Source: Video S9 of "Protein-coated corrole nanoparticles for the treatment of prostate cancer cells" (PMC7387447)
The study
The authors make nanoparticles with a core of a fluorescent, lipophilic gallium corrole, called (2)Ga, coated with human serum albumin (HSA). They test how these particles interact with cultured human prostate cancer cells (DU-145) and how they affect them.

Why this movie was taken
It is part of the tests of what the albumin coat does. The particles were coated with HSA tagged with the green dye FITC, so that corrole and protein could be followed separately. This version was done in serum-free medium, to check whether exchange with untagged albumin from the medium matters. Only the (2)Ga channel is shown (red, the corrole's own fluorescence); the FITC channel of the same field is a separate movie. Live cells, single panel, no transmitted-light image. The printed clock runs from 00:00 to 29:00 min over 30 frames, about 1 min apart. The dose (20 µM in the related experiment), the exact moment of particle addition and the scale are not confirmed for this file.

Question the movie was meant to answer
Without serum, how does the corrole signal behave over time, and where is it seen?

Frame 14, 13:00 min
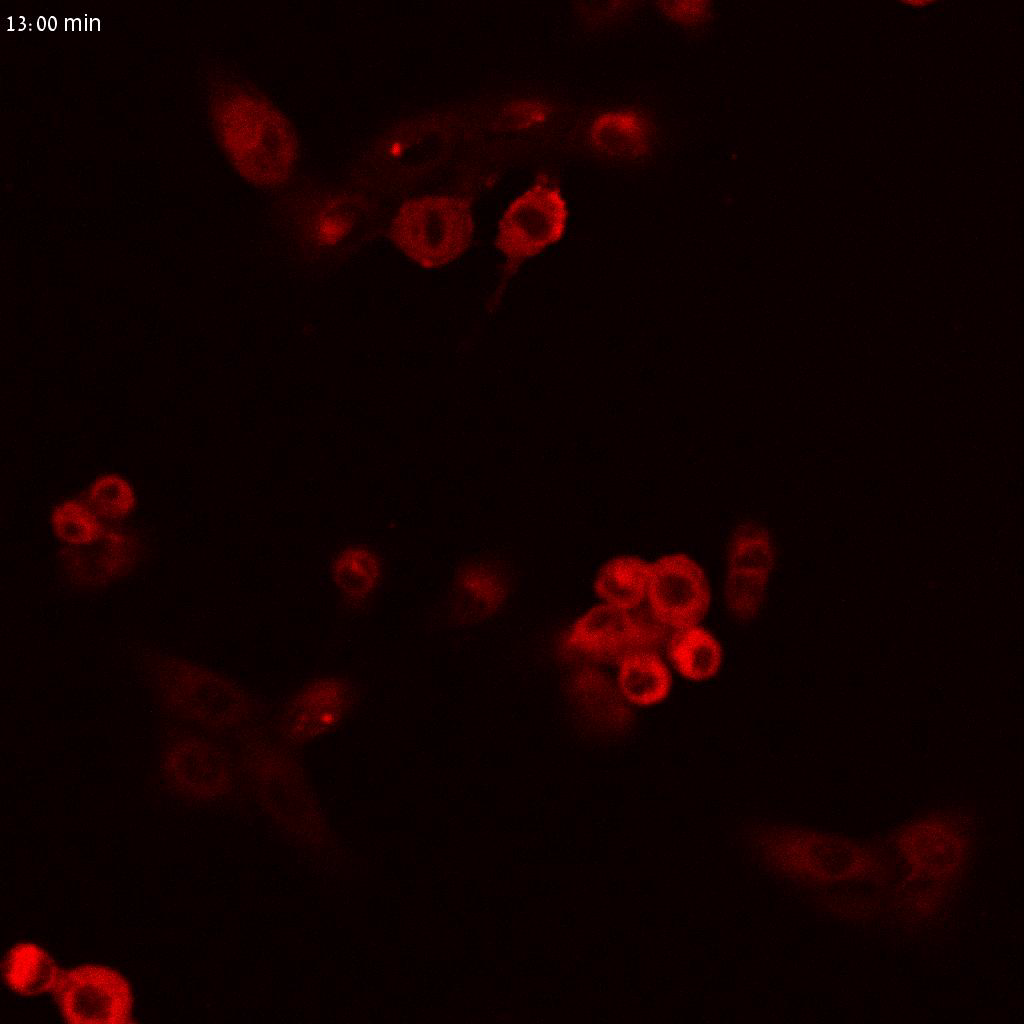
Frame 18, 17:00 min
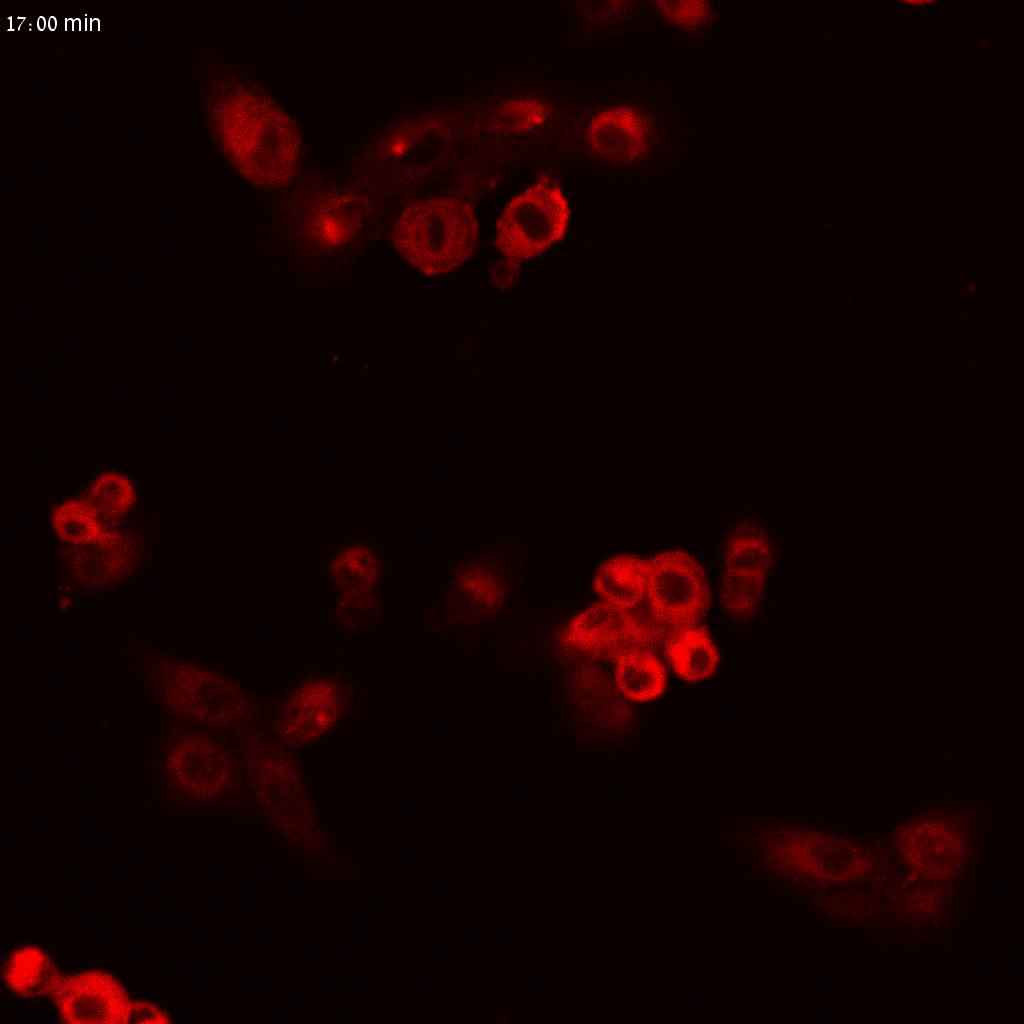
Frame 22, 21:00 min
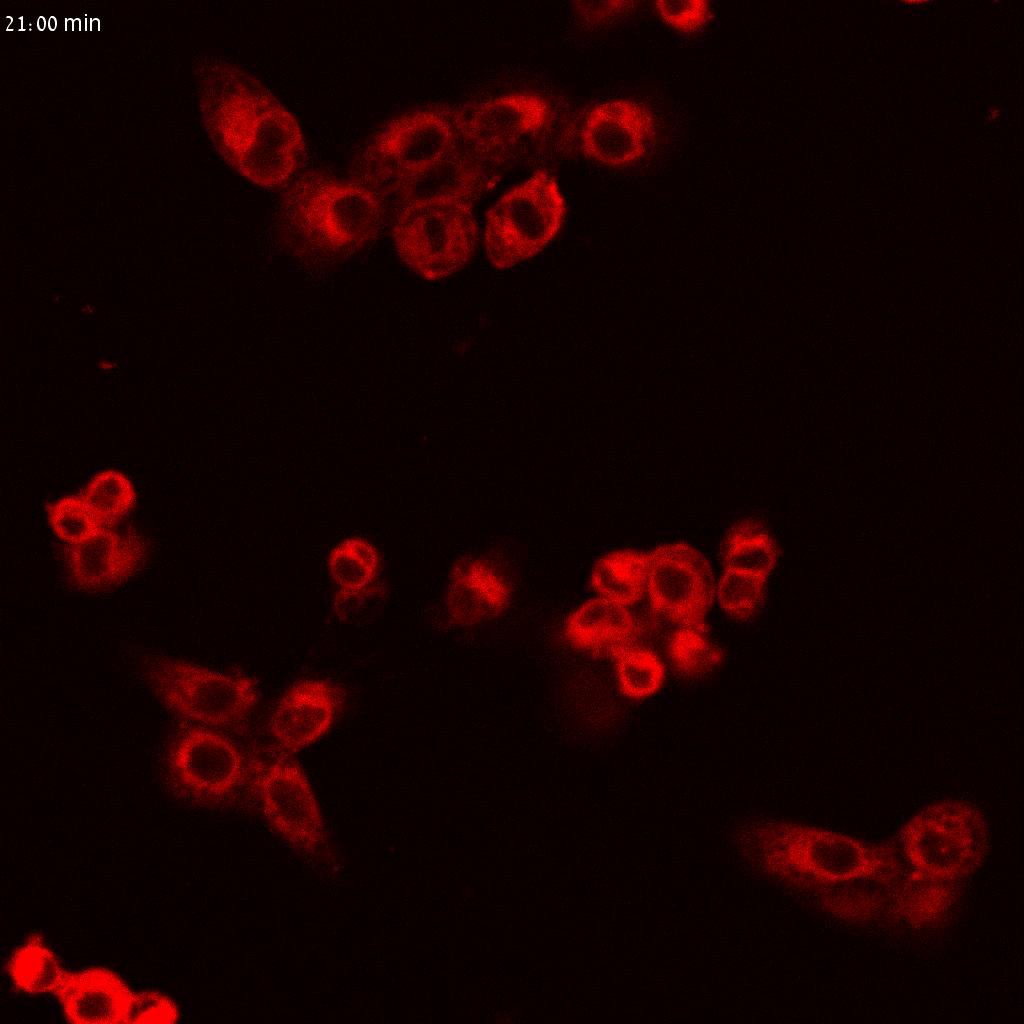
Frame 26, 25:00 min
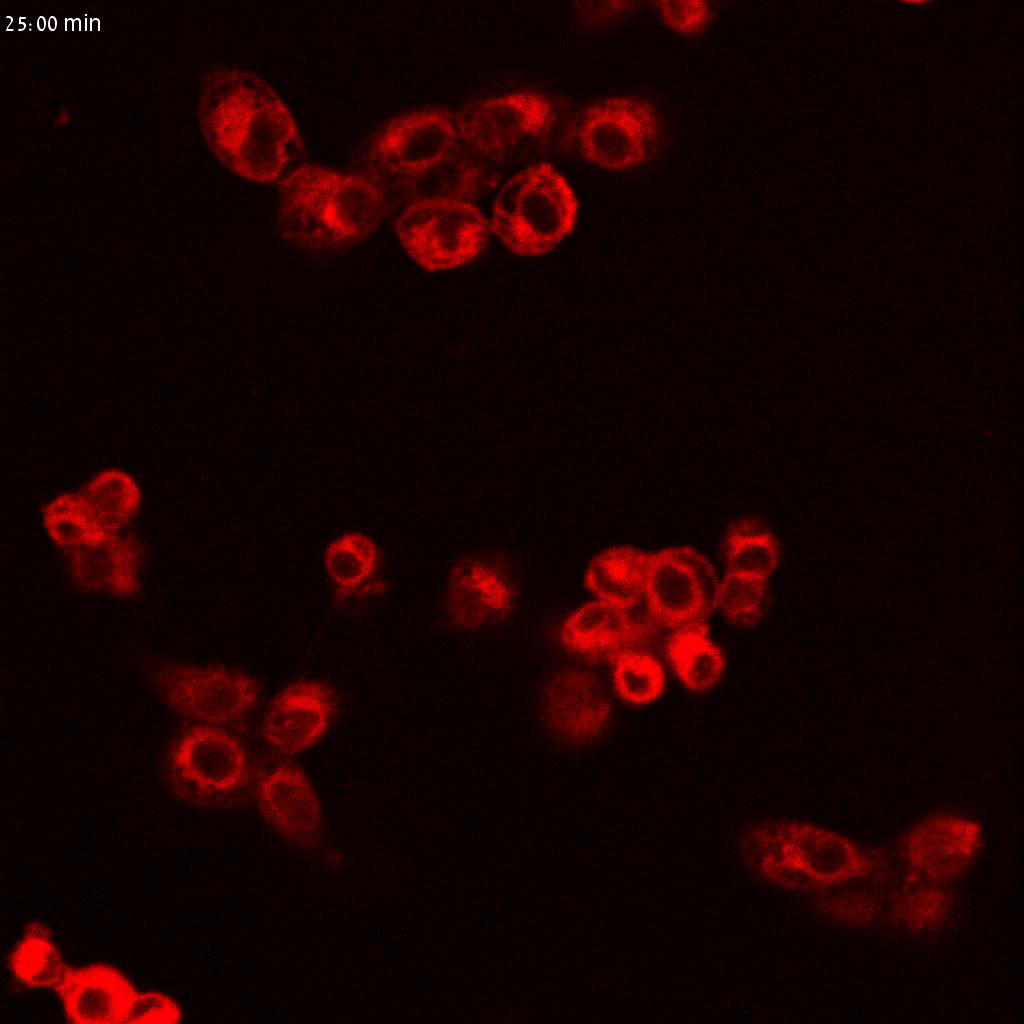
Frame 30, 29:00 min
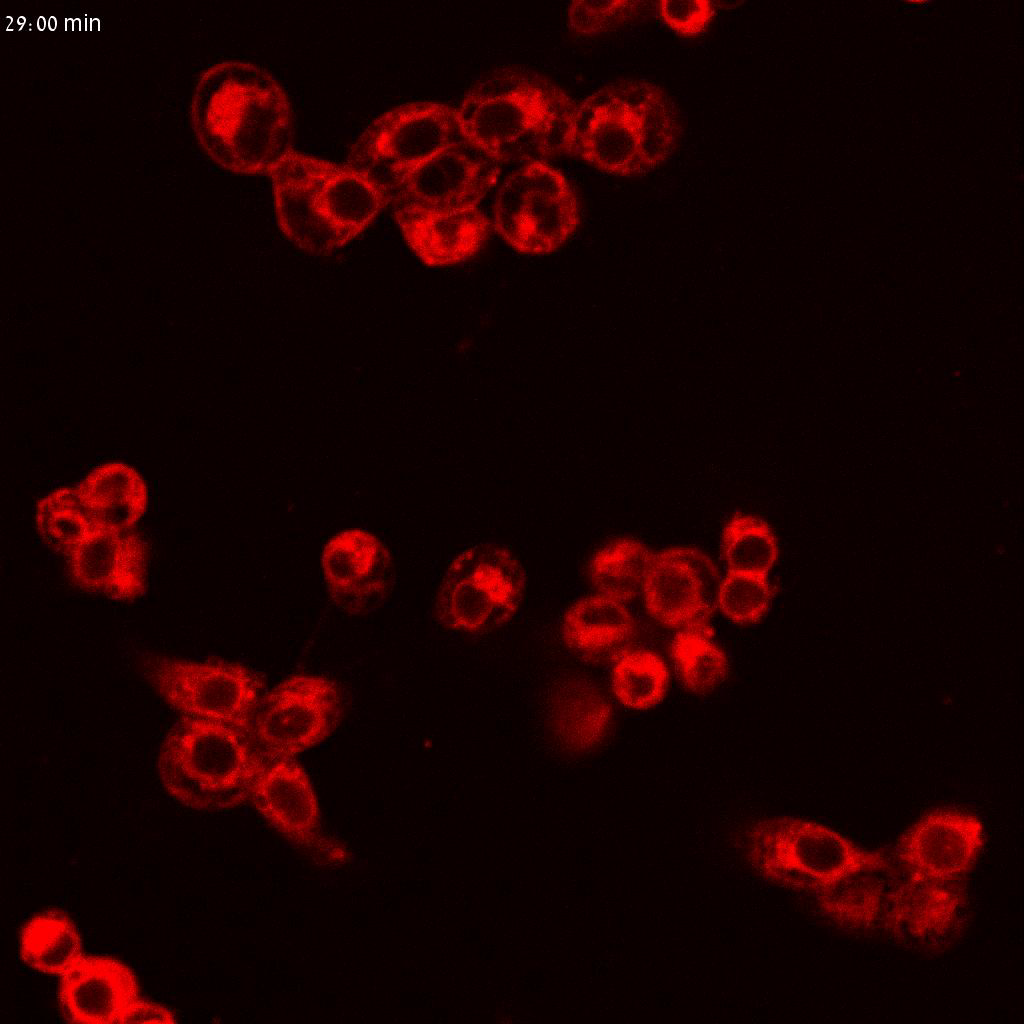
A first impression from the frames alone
A swollen cell collapses within one frame interval and corrole signal then covers its nucleus. Frames: at 23 min this cell is round, with a distinct rim and dark peripheral gaps. At 24 min it is smaller, irregular and hazy, and its dark nucleus is no longer clear. The notes record tagged albumin entering it at the same minute. Its neighbour stays sharp, which argues against focus alone. Inference: swelling ended in plasma-membrane rupture and deflation, and corrole or corrole-albumin then reached nuclear or overlying membranes. The corrole channel alone therefore carries a time mark of lysis.

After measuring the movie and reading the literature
A swollen dying cell bursts, deflates, admits albumin
A prostate cancer cell given corrole particles swells, sags within a minute and fills with tagged albumin, but the corrole haze over its nucleus mostly fades again, and only 2 of 6 cells that albumin entered showed a clear collapse.

What cannot be tested comes first: there is no z-stack, volume measurement or impermeant DNA dye, so rupture and deflation are inferred from two single-plane channels in one field.

In the lower-right group one cell rounds up and grows over several minutes, its rim sharpens, dark gaps open at its edge and its nucleus becomes a clear hole in the corrole signal. At 24 min it is smaller and hazy and the hole is gone. Area falls 16% and edge sharpness 22% in one interval; 13 intact cells never lose more than 7% and 8%. A field-wide dip at 24-25 min, shared by the neighbour, exaggerates the step but does not explain it.

The paired albumin movie shows why. Until 23 min the cell excludes HSA-FITC. Albumin over its nucleus then climbs to 0.47, 0.87, 1.24 and finally 2.31 times the medium, while the adjacent cell still excludes it at 29 min. The barrier has failed. The exact minute is softer than the first reader stated: the value at 24 min could come from medium above a flattened cell, and only from 26 min is entry certain. Swelling followed by rupture and contraction is the known course of lytic death.

The second half of the claim is weaker. The nuclear-to-cytoplasmic corrole ratio rises from 0.41 to 0.90 and returns to 0.54 within three minutes, while nuclear albumin almost doubles. The same haze was present before swelling, when the cell was intact. A likely cause, inferred, is how much nucleus the optical section crosses. Against this, nuclear corrole stays above its pre-collapse level here and rises after entry in two other cells, so modest nuclear entry is not excluded.

Nor is the collapse a dependable mark. Albumin entered six cells; two showed a distinct drop in outline and sharpness, four did not. Corrole alone would miss most of these events.

What remains of interest is a separation. At the last frame albumin is higher over the nucleus than around it in five of six entered cells, and corrole is lower in six of six. In this field bright diffuse albumin marks cells that lost their barrier. The paper reports necrosis and coat fluorescence after 15 min but, in the text read, does not connect the two; the x10 serum movie looks alike by eye only. Propidium iodide with z-stacks would test it. This is a real event and a new example of familiar lytic death, of modest interest.

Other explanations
1. Focus change alone. For: field-wide dip at frames 25-26. Against: A's step exceeds all 13 intact cells, the adjacent cell's sharpness is 9.0 then 8.9, and FITC then exceeds medium. About 5% as whole cause.
2. Corrole, or corrole-albumin, truly enters the nucleus. For: nuclear red ends above its pre-collapse value in A and rises after entry in B and C. Against: at the last frame red is lower in the nucleus than around it in 6 of 6 entered cells (0.40-0.64), while FITC is higher in the nucleus in 5 of 6 (1.06-1.70); final ratios overlap those of intact cells. About 25% as a modest contribution, not tested by depth imaging.
3. FITC bleeding into red. Against: in A red falls while green rises in the same pixels. Under 3%.
4. Albumin uptake by endocytosis. Against: diffuse fill, sudden start, nuclear, above medium. Under 3%.
5. Detachment or rolling. Against: position kept. About 3%.

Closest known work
Nearest: PMC6294780 (opened, passages). Pyroptotic macrophages swell by up to 50%, starting about 13 min before rupture, and contract after lysis, timed by Sytox Green. Same swell-rupture-contract order; different cell, trigger and probe, and volume was measured there. Left as new: the case in corrole-treated DU-145 cells, and that albumin and corrole end in different places.
PMC5682879 (opened, passages): single-cell time-lapse separating permeability and swelling from lysis in macrophages.
PMC8720079 (opened, passages): timed influx of labelled dextrans into dying cells, by flow cytometry; same logic as albumin entry.
PMC10657445 (opened, passages): swelling activates NINJ1-dependent permeabilisation; mechanism not tested here.
PMC6381154 (opened, passages): earlier corrole-albumin particles; no lysis in the passages found.
PMC7387447 (opened): source paper.

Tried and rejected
Corrole channel as a general time mark of lysis: came out against. Clear area and sharpness drop at entry in 2 of 6: A (-16%, -22%) and D (-11%, -17%). E loses 10% of sharpness, 1% of area; F loses 5% of area but sharpens; B loses 2% of area with no blur; C's outline grows. The nuclear ratio does not jump at entry in B, C, E or F, and in D it rises mainly one frame earlier. Loss of total corrole at lysis: rejected, the neighbour dips too. Bleed-through: rejected. Drift, saturation, repeated frames: not the cause. E's surrounding ring includes touching neighbours before entry, so its early ring values are unreliable.

